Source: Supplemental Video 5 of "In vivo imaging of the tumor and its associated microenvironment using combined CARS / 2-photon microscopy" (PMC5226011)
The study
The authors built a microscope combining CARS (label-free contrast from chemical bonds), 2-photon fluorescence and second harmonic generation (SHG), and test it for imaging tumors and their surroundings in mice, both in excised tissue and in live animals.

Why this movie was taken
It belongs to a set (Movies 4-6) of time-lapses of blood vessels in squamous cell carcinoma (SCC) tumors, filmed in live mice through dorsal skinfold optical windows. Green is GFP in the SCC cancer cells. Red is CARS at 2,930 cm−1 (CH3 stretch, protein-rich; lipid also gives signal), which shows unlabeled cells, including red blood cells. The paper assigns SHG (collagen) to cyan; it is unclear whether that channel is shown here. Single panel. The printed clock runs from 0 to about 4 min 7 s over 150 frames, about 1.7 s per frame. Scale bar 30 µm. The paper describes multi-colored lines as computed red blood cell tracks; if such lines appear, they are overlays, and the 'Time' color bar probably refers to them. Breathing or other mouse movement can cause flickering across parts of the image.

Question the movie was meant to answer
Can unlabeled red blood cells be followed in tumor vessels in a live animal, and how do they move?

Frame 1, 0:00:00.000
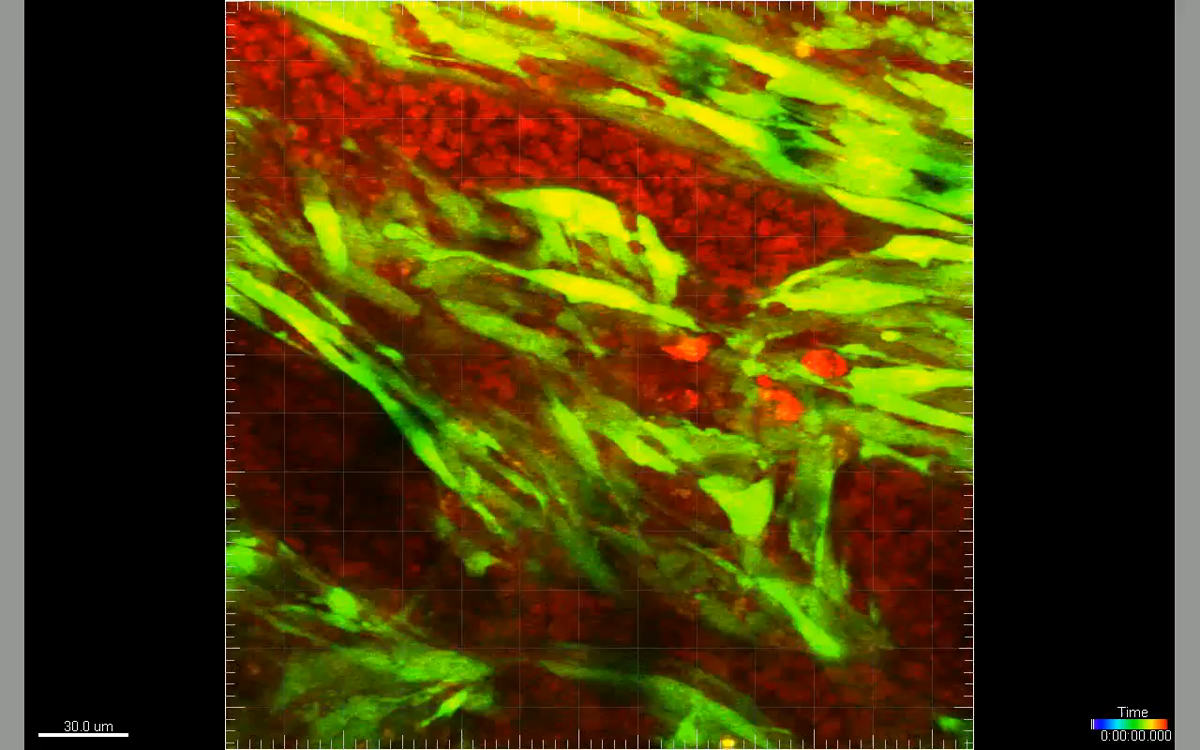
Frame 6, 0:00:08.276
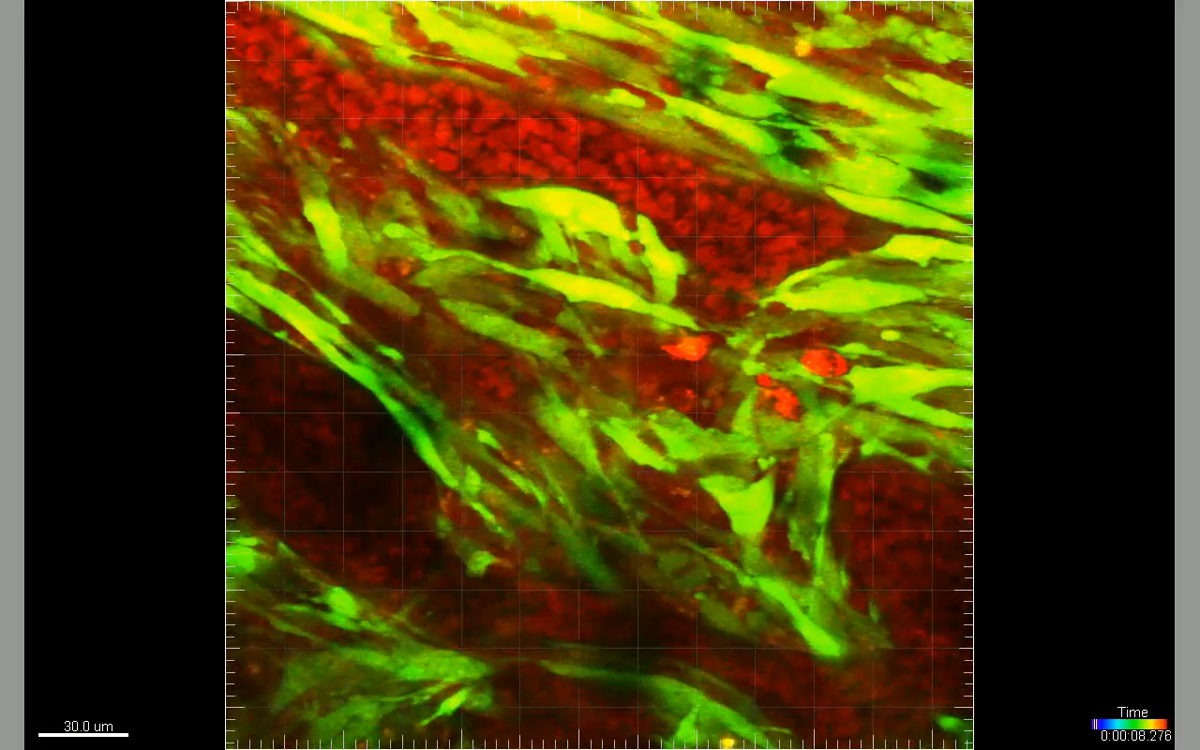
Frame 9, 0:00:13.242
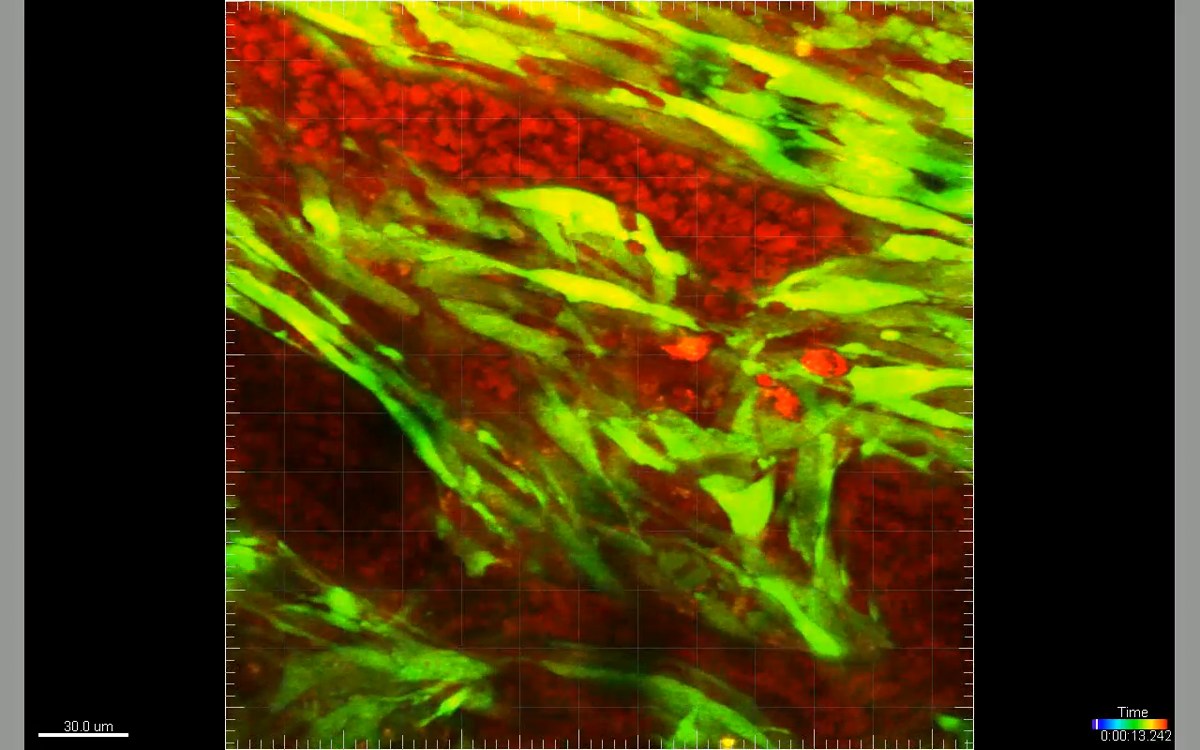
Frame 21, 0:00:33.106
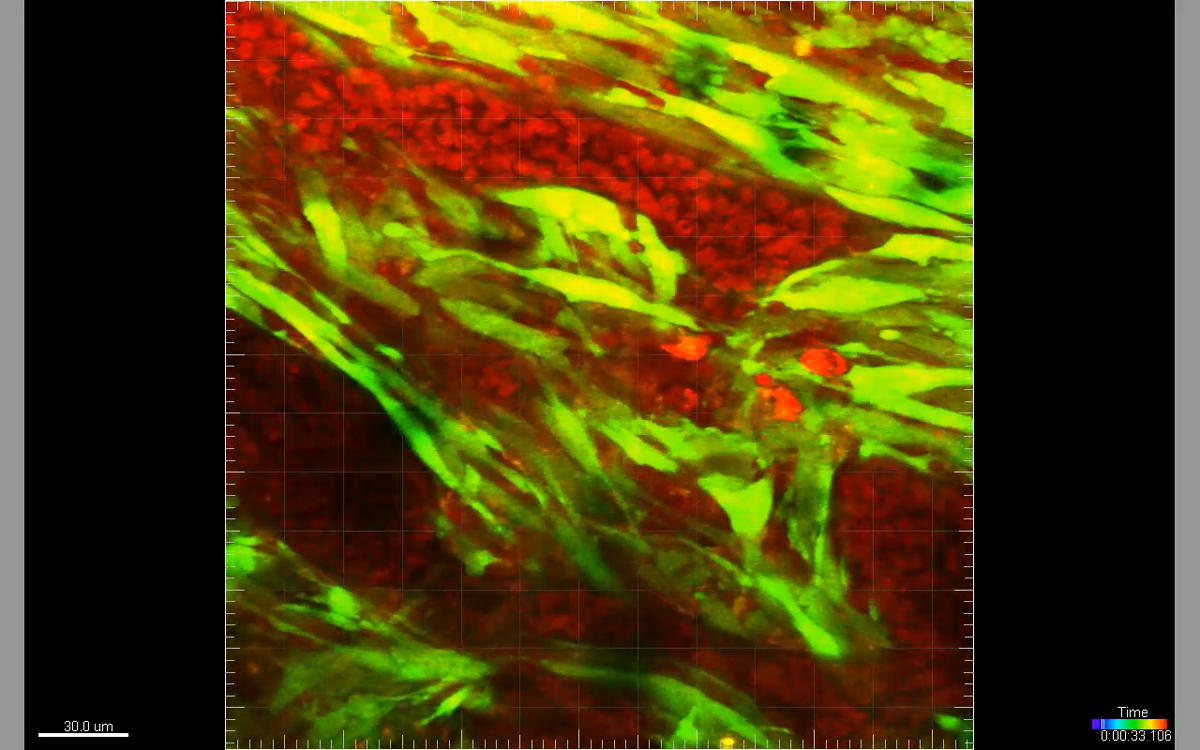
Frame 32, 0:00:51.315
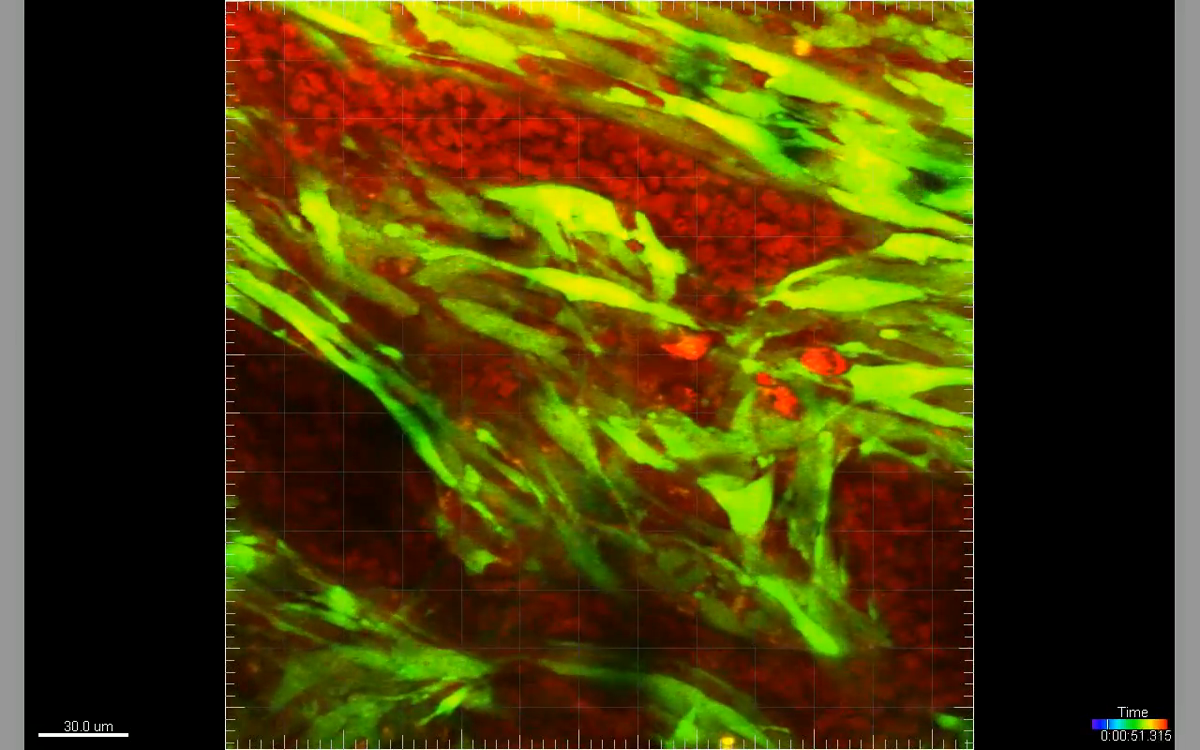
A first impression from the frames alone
The large vessel takes a larger share of flow in the reversed direction. At the start the fast channel ran at about 2-2.5 µm/s while the middle of the large vessel crept at about 0.05-0.25 µm/s and its broad end hardly moved. After reversal, at about 2-2.7 µm/s in the fast channel, the middle reached about 0.25-0.4 and the broad end about 0.9 µm/s. Flow therefore divides differently in the two directions. Direction-dependent red cell packing at a junction, loosening of a jammed column, or altered boundary pressures could do this. Slow refocusing toward the vessel axis could mimic it.

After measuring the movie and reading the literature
One tumor vessel reversed before its neighbors
In one movie of a living mouse tumor, a slow vessel packed with red cells moved about four times faster at its middle after blood flow turned round, but it had turned about half a minute before the vessels around it, so the gain does not show that one flow divides differently in its two directions.

What cannot be tested comes first. The field shows one reversal, so direction and elapsed time are inseparable; pressure, depth and lumen volume were not recorded; and the two other blood-flow movies contain no reversal. Any cause is therefore inference.

The speeds are real. Red cells in the lower-right vessel start at about 2.4 µm/s, slow, hover near zero and run back at about 2.4. The side branch and bottom channel follow nearly symmetrically. The middle of the large packed vessel moves at 0.08 µm/s before and 0.33-0.39 after; its broad end goes from slightly backward to about 0.85 backward. The gain is four- to sixfold at the two middle sites but only 1.5-fold at the far end. Kymographs agree. A static cancer cell and injected motions of 0.02-0.20 µm/s show that such slow speeds are measurable. The observation is confirmed.

The interpretation is partly supported. The reader pictured one flow dividing differently in two directions. The large vessel, however, turns before the others. At frames 26-32, five of six large-vessel sites run backward and one is within noise; at frames 32-38 all six do. In both intervals all six sites in the neighboring vessels still run forward. It leads the lower-right vessel by about 28 s and the others by up to about 55 s. These sites share one event, so the count describes consistency, not repetition.

If one quasi-static pressure drove everything, all vessels would stop together. Different turning times point to at least two changing pressures, or to a swollen vessel emptying. Both are inferred.

The reader's own test is mixed. A line through zero fails in 24 of 24 comparisons. A line with an offset is best or close to it in 19 of 24. In five a bend is better, including three of six with the reader's own reference, the lower-right vessel; four bend in the reader's direction and one the other way. Those fits used an estimator that reads 0.04 µm/s as zero, and the lower-right vessel is poorly correlated at its fastest, so the bend is suggestive only. A loosened packed column remains possible.

The paper shows this field as Fig. 5b image 3, 'Only branch', with one unsigned mean speed; the passages read do not mention reversal. Flow reversal in tumors is already listed in a review. What is left as new is the cell-resolved order of turning, in one event. Fast z-stacks over several reversals would decide between pressures, compliance and packing.

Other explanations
1) Direction-dependent resistance or loosening of a packed column, 0.2 as main cause. Test needed: several reversals, to separate direction from elapsed time; cannot be run, there is one. For: LR-referenced bend at E and both middle sites; late acceleration at similar LR speed. Against: does not make vessels reverse at different times; far end and near-junction sites show no such gain in slope.
2) Compliance: a swollen vessel emptying as pressure falls, 0.15. Test needed: lumen volume; cannot be run from one plane. For: early reversal, backward motion increasing toward E (0.05-0.06 at mid sites, 0.26 at E). Against: reversed motion lasts over 3 min and accelerates. May coexist with the best explanation.
3) Refocusing, 0.03. Test needed: z-stack; none. Against: cannot change the sign of motion; tissue pattern and sharpness stay nearly constant. For: moving-region variance at the middle rises and sharpness falls slightly late, so a small contribution is not excluded.
4) Tracking or drift artefact, 0.02. Against: static cell, calibrated injection, kymograph.

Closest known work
Nearest, opened: PMC3498626, a review that lists flow stops, unstable velocities and 'flow reversals' among tumor flow abnormalities and links reversal to interstitial-microvascular pressure coupling. Same: reversal in tumor vessels is known. Left as new: cell-resolved timing of one vessel reversing before its neighbors, in one event.
PMC2033835 (opened): laser Doppler flux in two mouse tumors, more than twofold fluctuation in over half of microregions in 1 h; flux without direction, its 'reversed' means recovery.
PMC6048163 (opened): red cell velocity analysis in dermal vessels; no flow reversal in passages found.
PMC6750893 (opened): no match for the reversal terms searched.
PMC2682204 (opened) and PMC10519277 (opened): network structure and wall stress; no flow reversal in passages found.
PMC5355999 (abstract only): red cell aggregates dividing at a bifurcation in vitro; not opened.

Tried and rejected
Refocusing as main cause (sign changes, stable tissue pattern). Line through zero (worst or far from best in 24 of 24 fits). Turn frames from the grid-search estimator in a check: rejected, since 0.041 µm/s was read as zero; replaced by the sub-pixel estimator in a check. Long-gap tracking in LR and lower-left before frame 26: decorrelated, not used. My earlier in-plane flux balance (reverse outflow about three times the supply) was a rough estimate from speeds and widths, not a computed result, and is withdrawn. Nine literature searches in open papers found no cell-resolved staggered reversal; older paywalled work was not reachable.

